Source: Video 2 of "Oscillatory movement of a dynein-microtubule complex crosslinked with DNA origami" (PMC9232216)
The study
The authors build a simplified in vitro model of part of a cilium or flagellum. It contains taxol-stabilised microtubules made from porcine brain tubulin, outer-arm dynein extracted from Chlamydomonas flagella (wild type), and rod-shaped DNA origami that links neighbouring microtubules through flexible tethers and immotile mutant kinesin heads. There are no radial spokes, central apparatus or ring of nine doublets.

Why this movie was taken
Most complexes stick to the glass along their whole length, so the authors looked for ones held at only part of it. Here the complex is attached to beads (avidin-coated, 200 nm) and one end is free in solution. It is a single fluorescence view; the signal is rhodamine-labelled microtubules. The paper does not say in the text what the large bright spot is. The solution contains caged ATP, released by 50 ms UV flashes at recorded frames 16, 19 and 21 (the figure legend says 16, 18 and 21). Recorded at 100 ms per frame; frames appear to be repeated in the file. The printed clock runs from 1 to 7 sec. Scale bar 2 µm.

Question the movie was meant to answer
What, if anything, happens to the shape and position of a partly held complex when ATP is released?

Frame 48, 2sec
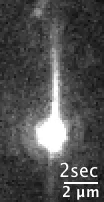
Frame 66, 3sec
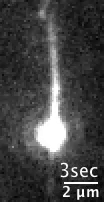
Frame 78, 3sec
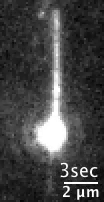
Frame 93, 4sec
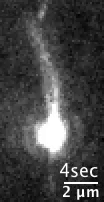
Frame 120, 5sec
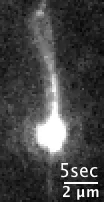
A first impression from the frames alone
The shaft creeps slightly to the opposite side before its first large stroke. The notes call the motion one-sided. In the sampled frames 78, 85 and 91, however, the outer shaft moves step by step past the line of the proximal shaft to the side away from the later bend, by roughly 0.15 µm at frame 91. It is sharp and quiet while it does so, then snaps the other way by about 1.5 µm. Other clear leans go toward the usual side. A slow opposite excursion followed by a fast reversal could mean that two dynein groups pull against each other until one yields, or that links load before release. It is only one or two pixels and occurs before one stroke only; it is not seen in frame 129 before the second stroke. Thermal drift or focus tilt remains possible.

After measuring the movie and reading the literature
Sideways swing before the big bend: already plotted
Before its first big bend to the left, the artificial cilium-like bundle really does stand to the right of its resting position for half a second, but it gets there in one jump, is nearly straight rather than bent the other way, and the authors already plot and explain this swing.

The reader noticed that, before its first large bend, the free shaft leans away from that bend, and suggested a slow build-up between opposed dyneins. No test available here can decide what drives the lean. The lean itself is real, most of its description is not, and the authors have already published it.

The file contains 67 distinct exposures of one complex. In all five exposures of the episode (27-31, frames 78-92) the outer shaft stands 340-480 nm, and the mid-shaft 260-360 nm, to the right of its position before ATP; the pre-ATP maxima are 150 and 84 nm. The held mass does not move, so this is not drift, and ordinary thermal spread is unlikely.

It is not mainly a creep. The shaft jumps 300-440 nm between exposures 26 and 27; a step fits better than a ramp, and the remaining upward slope is not significant. Nor is it a reversed bend. In 11 of 11 right-side exposures the shaft is nearly straight with slight residual bow to the usual side, and mirrored frames show that an opposite bend as large as the left one would have been detected. One of the eleven is poorly fitted, and two blurred exposures elsewhere gave unreliable opposite values.

Nor is it unique. The two largest left strokes both start from the right, including the second, where the reader thought the lean absent. But only 2 of 6 right-side episodes lead to a stroke. In Video 3, the one other testable movie, no opposite excursion comes first.

So the shaft repeatedly straightens from a rest shape already bowed left, which plots as positive displacement. I first described this as two states, but the positions do not separate into two groups. The cause is untested: opposite dyneins may slide the pair back, or load-bearing dyneins may let go. The tip may also have been caught on the neighbouring filament, which it overlaps just before the jump, but that overlap follows partly from its position, and the neighbour does not recoil as expected.

Fig. 8B plots this episode, up to about +380 nm at labelled frame 31 and then about -570 nm. The text takes displacement in both directions as evidence for two opposed groups. The nearest other paper opened, a two-filament theory, obtains cycles with motors on one filament. What remains is a modest comment from one complex: straightening by itself does not require opposed motors.

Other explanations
1. Slow loading by two antagonistic groups until one yields (the reader's). For: beyond the pre-ATP range, sharp, followed by a fast reversal; 2 of 2 largest left strokes start from the right. Against: no significant ramp, no opposite curvature, and 4 of 6 right-side episodes lead to no stroke. By chance, two strokes would both start from the right about 5% of the time, but the steps were chosen as the largest, which favours a far-right start, so this is weak. About 0.1.

2. Tip release from the neighbouring filament. For: in exposures 25-26 the neighbour's end is bright (158-160) with no clear separate shaft peak; at 27 the shaft is separate at x=56. Extrapolated gap 5.3 and 3.0 px, then 14.3. Against: the gap shrinks whenever the shaft is left, so the link is partly automatic; the right jump at exposure 62 began from a gap of 7.1 px; and the neighbour's end goes slightly right (p about 0.02, 0.08 in one band), not left as it should if released. Overlap in projection is not attachment. About 0.15 as a contributor.

3. Whole-field drift. Excluded: the held mass is still.

4. Thermal swing. Five consecutive exposures beyond the pre-ATP maximum make it unlikely (about 0.05), although only 15 pre-ATP exposures exist. The single-exposure right positions at 57, 62 and 66 could be partly thermal.

5. Out-of-plane tilt or focus. The plateau is sharper and brighter, so rotation into the focal plane may contribute; defocus alone cannot move the centreline 300-480 nm. Tilt could also hide curvature. Not testable in a single view.

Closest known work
Nearest: PMC9232216 (opened; source paper). Same movie, same excursion, same two-group reading. Left over: the measured absence of opposite curvature in 11 of 11 right-side exposures, and the order relative to strokes (2 of 6 episodes).

PMC8728166 (opened, passages): theory of two clamped filaments with motors; limit cycles can run through motor detachment; it cites an earlier dynein-microtubule pair switching between a buckled and a straight state. Same: bent/straight motion of a clamped pair. Differs: motors on one filament, no DNA links, theory. It shows that opposed groups are not required in principle.

PMC4749303 (opened, passages): oscillatory sliding of doublet bundles from bull sperm; different system.

PMC10310797 (opened, passages): forces of axoneme fragments; cites the source paper's bending without re-analysis in the passages read.

Aoyama & Kamiya 2005 and Brokaw 2009 (cyclic association, buckling, dissociation of doublet pairs) are known here only through the source Discussion; not opened.

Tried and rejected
Two discrete states: one component preferred by BIC; claim dropped. Slow ramp: a step fits better. Drift: rejected by registration. Right lean as predictor of a stroke: 2 of 6 episodes. Tip release: geometry is confounded with position. First band fits failed in blurred exposures (11, 41) and were replaced by fits traced up from the base; exposures 41, 48 and 56 remain unreliable, and mirroring changes the size for exposures 45 and 62 little or moderately (+32 v. -7; +44 v. -44). Positive control: the fits recover the left strokes at 32 and 46, and mirrored frames give the opposite curvature. The glass-adsorbed control was not comparable. Searches did not find the original report of a synthetic two-microtubule axoneme.

